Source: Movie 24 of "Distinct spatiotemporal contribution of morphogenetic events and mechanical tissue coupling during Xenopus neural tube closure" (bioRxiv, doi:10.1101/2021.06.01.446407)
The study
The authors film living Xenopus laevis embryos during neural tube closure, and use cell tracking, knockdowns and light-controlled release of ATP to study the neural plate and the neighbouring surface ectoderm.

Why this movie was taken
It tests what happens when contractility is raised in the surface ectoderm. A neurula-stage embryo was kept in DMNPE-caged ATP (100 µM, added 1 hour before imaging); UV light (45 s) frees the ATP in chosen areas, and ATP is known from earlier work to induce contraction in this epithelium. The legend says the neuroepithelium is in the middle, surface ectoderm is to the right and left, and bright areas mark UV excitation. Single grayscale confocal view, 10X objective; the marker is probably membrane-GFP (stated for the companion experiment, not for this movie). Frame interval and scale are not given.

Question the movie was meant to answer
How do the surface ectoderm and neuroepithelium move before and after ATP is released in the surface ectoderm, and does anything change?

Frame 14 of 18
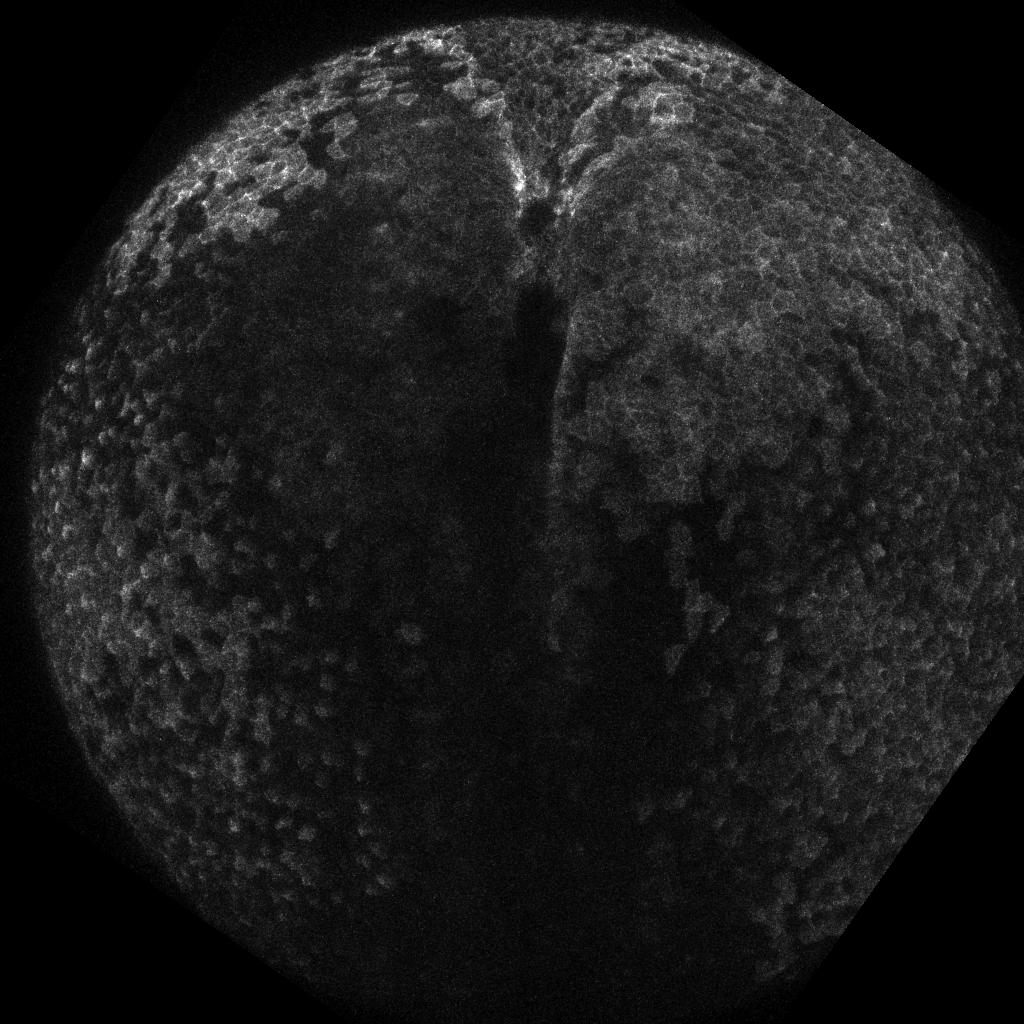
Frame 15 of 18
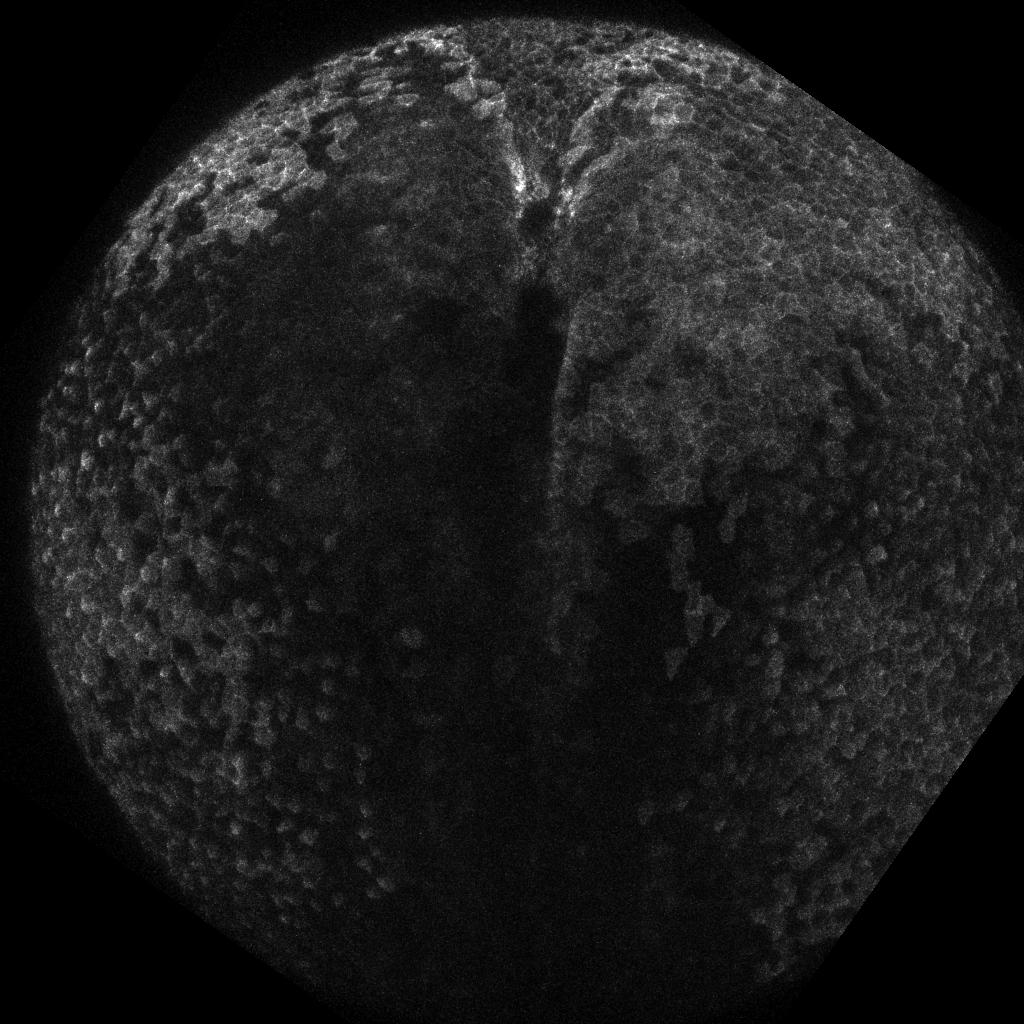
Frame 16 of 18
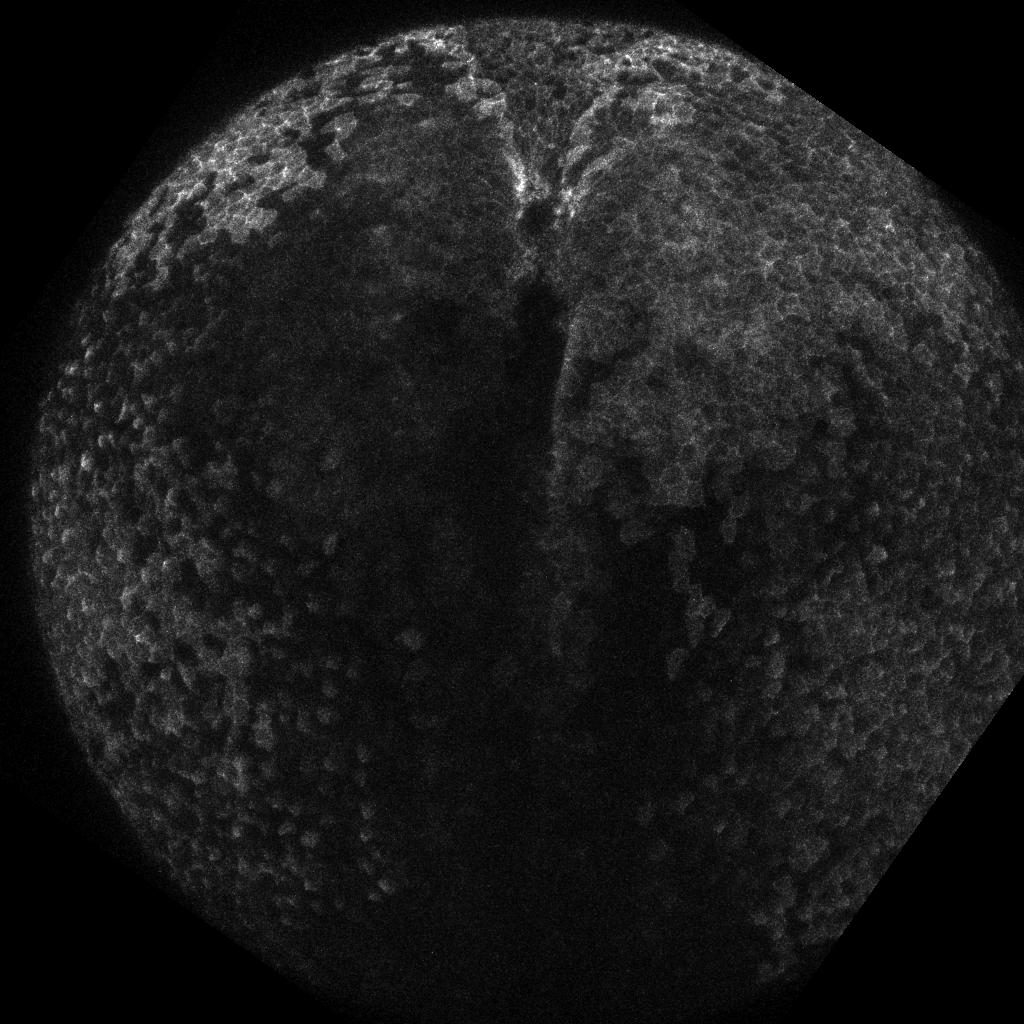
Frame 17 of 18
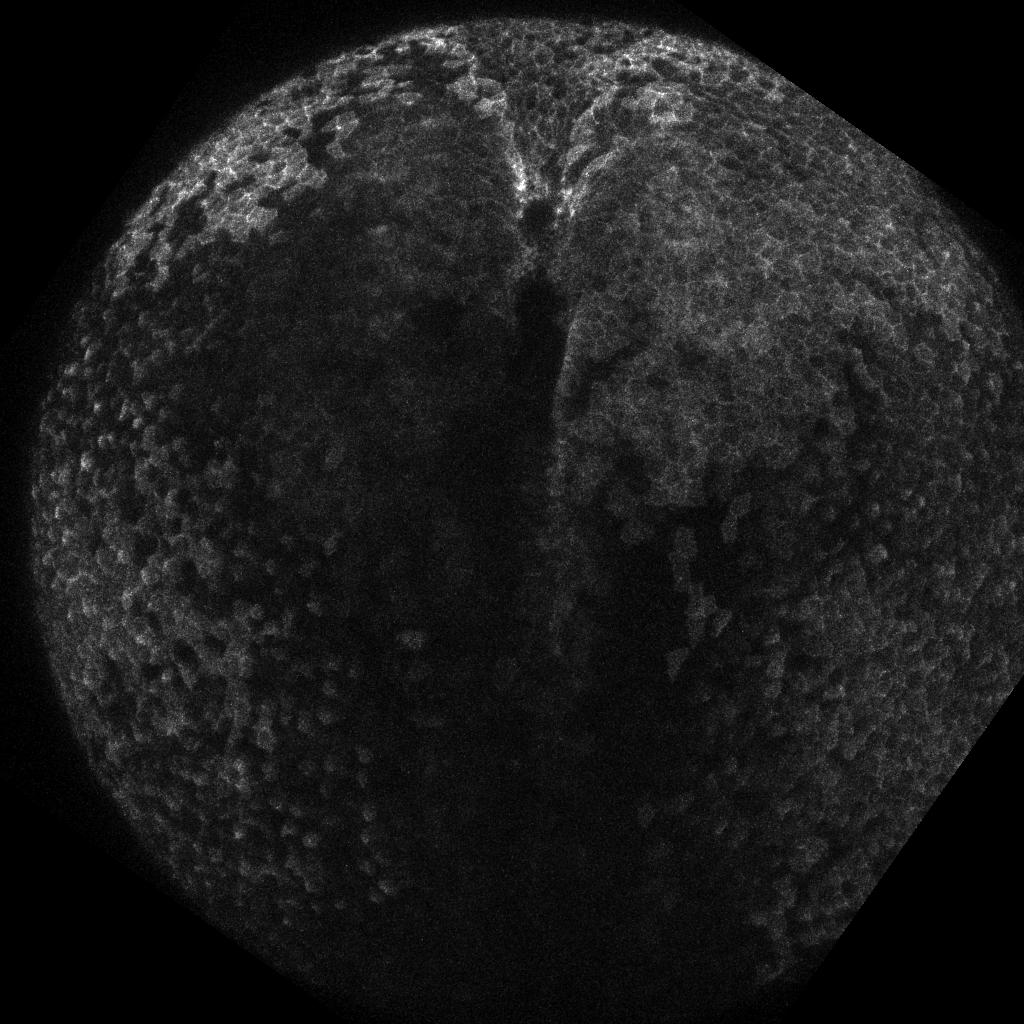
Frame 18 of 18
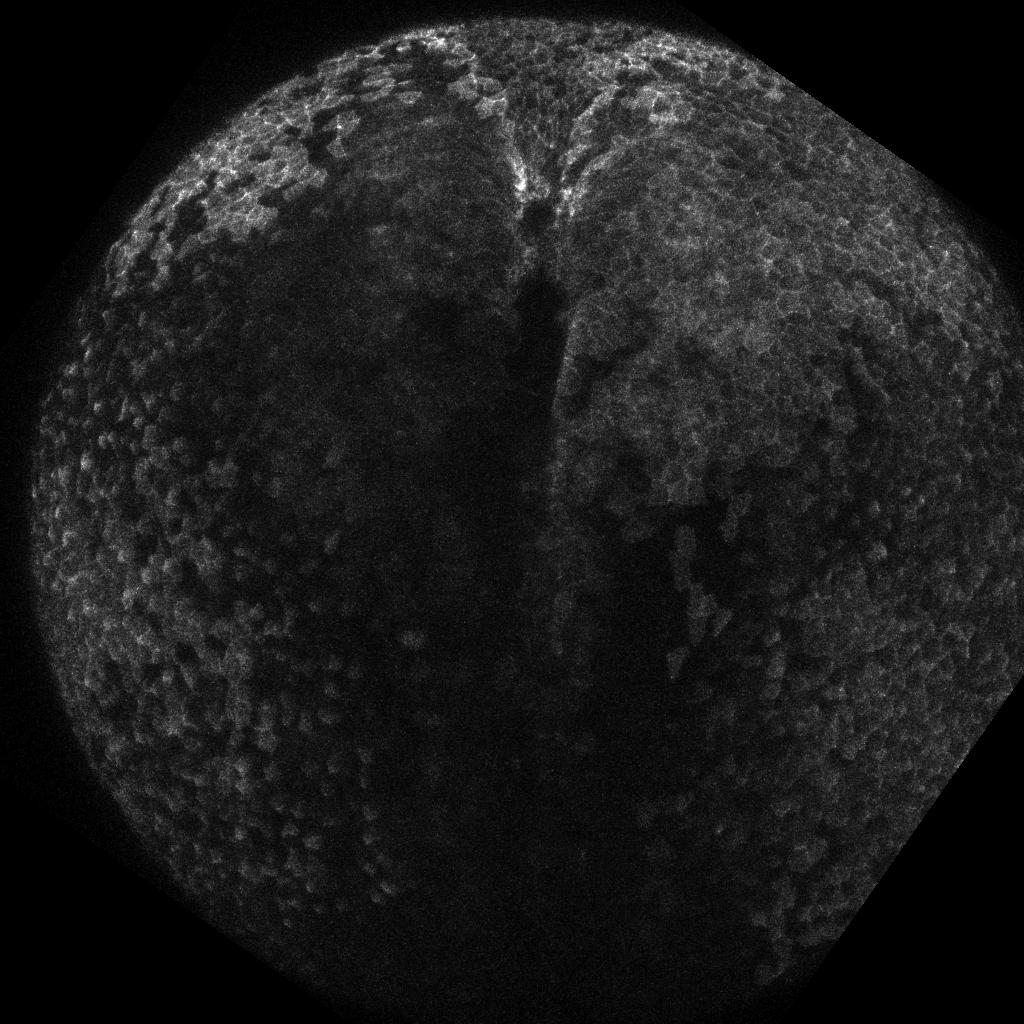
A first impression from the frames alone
Trunk ectoderm slips tailward, away from the patches that should be pulling it. The notes record both exposed flanks and the trunk ectoderm behind them slipping tailward in frame 15, with the trunk still doing so in frame 16. A patch contracting toward its own centre should draw the ectoderm behind it headward. Inference: the pull may come from more lateral or tailward tissue, the sheet may be recoiling after losing a headward pull, the exposed patch may be relaxing and re-expanding, or the embryo may have pitched slightly. This does not fit the simplest picture of local patch contraction.

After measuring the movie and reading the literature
Flank skin slides tailward after light-released ATP
In one frog embryo, after ATP was released in two patches of skin beside the closing neural plate, the flank skin moved tailward and outward for a few frames instead of headward and inward; the authors already plot this flow, neither lit patch shows measurable shrinkage, and whether the tailward part is sliding skin or a tilting embryo cannot be settled from this movie.

What could not be tested comes first. This is one embryo and one UV event, with no UV-only control, frame interval or z data. Cause and three-dimensional motion are therefore open.

During normal closure the flank ectoderm is drawn headward and towards the midline while the trunk lengthens, and the movie shows this before UV. Across the UV gap the trunk flanks move tailward by 4.7 px (left) and 2.6 px (right), then 3.1 and 2.5 px in frame 15, and 1.8 and 0.9 px in frame 16, returning near baseline by frame 18. In frame 15 every accepted trunk point moves tailward, 326 of 326. The observation is real. Its onset lies in the unrecorded gap, because frames 6-13 are frame 5 with bright discs.

The trunk does not leave the patches faster than before UV in frames 15 and 16: both go tailward together. I first read this as the embryo tilting or shifting. Checks weakened that. A uniform shift fits nearly as well as pitch (89 against 91%), pitch explains only 22% of the spatial pattern, and the UV gap itself does not fit pitch. The outline does not move tailward, so plain translation is out. The midline lags the flanks in 19 of 23 rows in frame 15, as expected of a sheet sliding past the plate, though tracking is poor along the dark groove. Pitch still fits frame 16 well. I hold tilt and sliding about equal. Common-mode steps also occur across Movie 22's UV gap and in untreated Movie 8 (13 of 58 intervals at 2 px or more).

The sideways part is firmer: the patches separate by 3.9 px in frame 15, reversing their approach, and the midline zone widens well beyond the pre-UV range.

The reader was right that contraction towards patch centres does not fit: 0 of 2 patches converge beyond the pre-UV range, while an injected contraction was recovered in 2 of 2. A contraction completed inside the gap is not excluded; ATP or lysate responses last about two minutes. Convergence elsewhere is seen on the right side only, 1 of 2, so tailward or lateral pulling is a lead, not a finding.

Fig. 6H of the source plots this tailward flow and Fig. 6I draws it; the text reports reversal and slowed closure. The published version, the nearest known work, gives vector angles from three embryos. What remains new is small: no measurable shrinkage at the lit patches in this embryo. I score the finding as already in the source paper.

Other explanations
1. Patches contract to their centres and pull neighbours (about 10%). Against: 0 of 2 patches converge beyond the null in 5->14 (+0.78, +1.40%), 14->15 (+0.05, +0.43%) or 15->16 (-0.45, -0.09%); leave-one-out pre-UV range is -0.57 to +0.25%. An injected contraction was recovered in 2 of 2 patches. It remains possible inside the unrecorded gap, or below about 0.6%.

2. Patch contracted during UV and is re-expanding (about 15% as a contributor). For: ectoderm contractions last about 2 min, then recoil (PMC12516192). Against: frame 14 patches are already larger, not smaller, than in frame 5.

3. Contraction elsewhere, or recoil of the sheet after losing a headward pull (about 25%; this overlaps the sheet-sliding reading). For: R tail converges in 5->14 (-2.23%; null -0.20 to +0.30) and R lateral zone in 14->15 (-0.63%; null -0.24 to +0.53). Against: each is 1 of 2 sides; L tail is only -0.04% and L lateral -0.07%, and L lateral expands +2.37% in 5->14. My first map had shown L tail -0.37%, so left-sided convergence is not robust. The midline zone expands +3.51, +1.86 and +1.10% (null -0.32 to +0.49), fitting a plate that widens or relaxes.

4. Splice artefact (under 5%): duplicated frames are static and cannot produce decaying motion in 14-18.

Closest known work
Nearest: PMC9340557 (opened by passages), the published version of this study. Same: ectoderm movement reverses after ectoderm uncaging, with vector angles relative to the body axes in 3 embryos. Left as new: only the absence of measurable convergence at the patches and the unchanged patch-trunk separation rate in frames 14-16, both from 1 embryo.
PMC12516192 (opened by passages): lysate/ATP gives a contraction starting at 10-20 s and lasting about 2 min, then recoil. Same tissue type and stimulus; differs by perfusion and no neural plate coupling in the passages read.
PMC9474505 (not opened, abstract only): light-driven apical constriction displaces adjacent regions in MDCK sheets.
Kim et al. 2014, cited by the source, was not found in the searches.

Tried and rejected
First full-search matching run gave no output; replaced by windowed cross-correlation. Rotation plus scale over-predicted held-out trunk motion (4.62 vs 2.92 px). My earlier claim that pitch/shift explains about nine-tenths of the motion, and was 60% likely as main cause, is withdrawn: a uniform shift fits almost as well and the outline does not shift. Bilateral tail convergence is narrowed to the right side. Movie 8, first sampled at every second interval, was rerun on all 58. Four searches found no paper on tissue moving away behind a contracting ectoderm patch.

